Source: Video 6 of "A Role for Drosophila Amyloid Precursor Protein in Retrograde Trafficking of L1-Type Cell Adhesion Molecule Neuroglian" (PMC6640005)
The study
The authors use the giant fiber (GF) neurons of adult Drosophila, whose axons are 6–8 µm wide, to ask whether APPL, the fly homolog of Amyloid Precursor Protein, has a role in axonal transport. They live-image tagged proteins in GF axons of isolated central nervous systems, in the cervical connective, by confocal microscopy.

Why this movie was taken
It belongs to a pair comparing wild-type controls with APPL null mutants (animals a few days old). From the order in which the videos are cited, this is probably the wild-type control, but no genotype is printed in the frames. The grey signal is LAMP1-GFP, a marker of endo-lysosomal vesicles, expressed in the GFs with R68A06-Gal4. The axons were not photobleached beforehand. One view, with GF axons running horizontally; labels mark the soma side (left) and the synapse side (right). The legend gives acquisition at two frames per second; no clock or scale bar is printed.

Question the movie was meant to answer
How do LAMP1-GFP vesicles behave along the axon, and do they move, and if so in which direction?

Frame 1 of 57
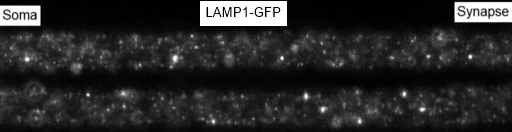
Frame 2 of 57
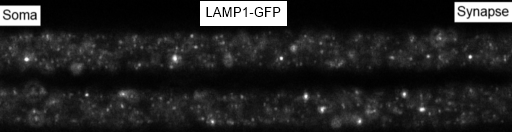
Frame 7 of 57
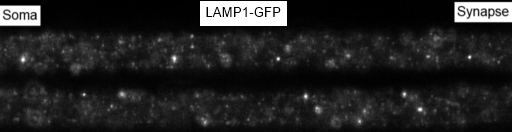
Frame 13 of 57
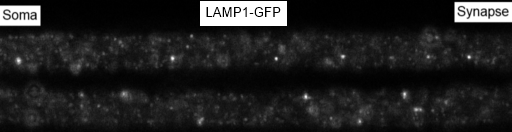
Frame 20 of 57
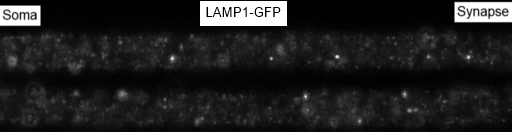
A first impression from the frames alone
Bright organelles seem confined to a few longitudinal lanes. Seen: in the upper axon, five compact bright organelles spread over most of the visible length lie at nearly the same transverse position (clear in frame 17), and the movers keep to it, while dim puncta fill the whole width. A parked vesicle shares the line with the movers. In the lower axon the bright ones fall near three levels: inner edge, middle and outer edge. Inference: bright endo-lysosomes may use a subset of microtubule bundles or preferred tracks in these very wide axons. The number of organelles is small, so chance alignment is possible.

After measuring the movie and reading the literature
One organelle lane in one fly axon
In one of the two giant nerve axons in this movie, most of the brightest LAMP1-marked vesicles sit or crawl on a single narrow line, but the neighbouring axon and both axons of a mutant movie show no such line, and dimmer vesicles move across the whole axon width.

Giant fiber axons are wide enough that a vesicle's position across the axon can be read as well as its position along it. The first reader saw bright LAMP1 organelles in a few lanes. A lane is supported in 1 of the 4 LAMP1 axons available, so the general claim fails the one repeat that could be run. Three needed tests could not be run: labelled microtubules, depth, and a second wild-type LAMP1 movie.

In the upper axon of this movie the alignment is real as a description. The five brightest in-focus organelles of frame 1 lie within about 3 px of one another across a 37-px-wide axon, spread along 440 px. About seven compact organelles share the line, five creeping toward the soma and two parked. Followed movers hold their level within 1-3 px, and the line tilts the same way as the inner axon edge. Against dim spots, with correction for window, spot number and four axons, chance gives p=0.002-0.016 in three frames showing the same organelles. A test that picks no spots by hand, correlating the row profile of moving signal between stretches of axon, finds it too (R 0.42, null limit 0.11) and survives leaving out any one mover. Drift and row artefacts do not explain it.

The evidence against is substantial. The narrowest window test is weak, and the effect fades as dimmer spots join. Several bright or blurred organelles lie off the line. Dim vesicles fill all rows and move at every level, with no significant lane once bright spots are masked. In the lower axon, only uncorrected after-the-fact cluster tests are positive; corrected window, line and persistence tests are not. Both axons of the mutant LAMP1 movie are negative, as are six straightened Nrg axons; one apparent Nrg hit was the tilted membrane. Those movies differ in genotype or cargo.

The best reading is one locally shared path in one axon, perhaps a microtubule bundle; that cause is inferred. Chance remains a serious rival, since the pattern was chosen after looking, and a thin slice partly equates 'bright' with 'in focus'.

The source paper counts flux and stationary vesicles from kymographs, which discard transverse position; no mention of lanes was found. Microtubule subsets that bias transport are already known in neurons. Transverse positions in many wild-type axons, in three dimensions with labelled microtubules, would decide it.

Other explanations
(1) Chance alignment noticed after the fact, about 25%. For: about seven organelles, one axon in four, effect fades with more spots, and choosing this pattern among all possible ones cannot be corrected. Against: corrected p=0.002-0.016.
(2) Optical selection, about 13%. For: one thin slice; large organelles outside it appear as rings or blurs, some off the line, so 'bright' partly means 'in focus'. Against: a horizontal slice does not by itself select one transverse position, and dim spots fill all rows.
(3) General preferred lanes for bright endo-lysosomes (stable or acetylated microtubules), about 5%. Against: 1 of 4 LAMP1 axons. For: lanes outside the imaged plane would be missed.
(4) Row, compression or drift artefact, about 2%. Against: no over-counted rows, drift under 1 px, organelles move independently.

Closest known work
Nearest opened: PMC5746200 (passages read): in neurons, microtubules of like orientation and modification form spatially separate bundles that bias transport; kinesin-1 prefers acetylated and kinesin-3 tyrosinated ones. Same: cargo using a subset of tracks. Differs: rat neurons, separation shown in soma and dendrites, axonal microtubules uniformly oriented, no LAMP1 positions. Left as new: only that bright LAMP1 organelles line up in one wide fly axon.
PMC11112122 (passages read): tubulin tyrosination balance affects axonal endolysosome transport; cites Mohan 2019, lysosomes recruited to detyrosinated microtubules and slowed there. No transverse lanes.
PMC5570280 (passages read): giant-fiber Nrg imaging with bright slow retrograde vesicles; kymographs, no transverse position found.
PMC9008462 (passages read): BDNF endosome tracks in DRG axons; no lane result found in those passages.
PMC6842214 (abstract only): parallel microtubule bundles as axonal highways.
Guardia 2016 (lysosomes on different microtubule tracks) is cited in PMC5746200 but was not found by search and not read.

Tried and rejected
Three lanes in the lower axon: not established (weak positives in checks reported above; the nearest-neighbour result rests on near-integer frame-1 centroids of a few pairs that separate over time). A lane shared by dim vesicles: not significant after masking. Row artefact or drift: excluded. A lane in Video 8 lower axon: removed by straightening. One organelle driving the result: no. Lanes in Videos 2, 8 and 10: none.

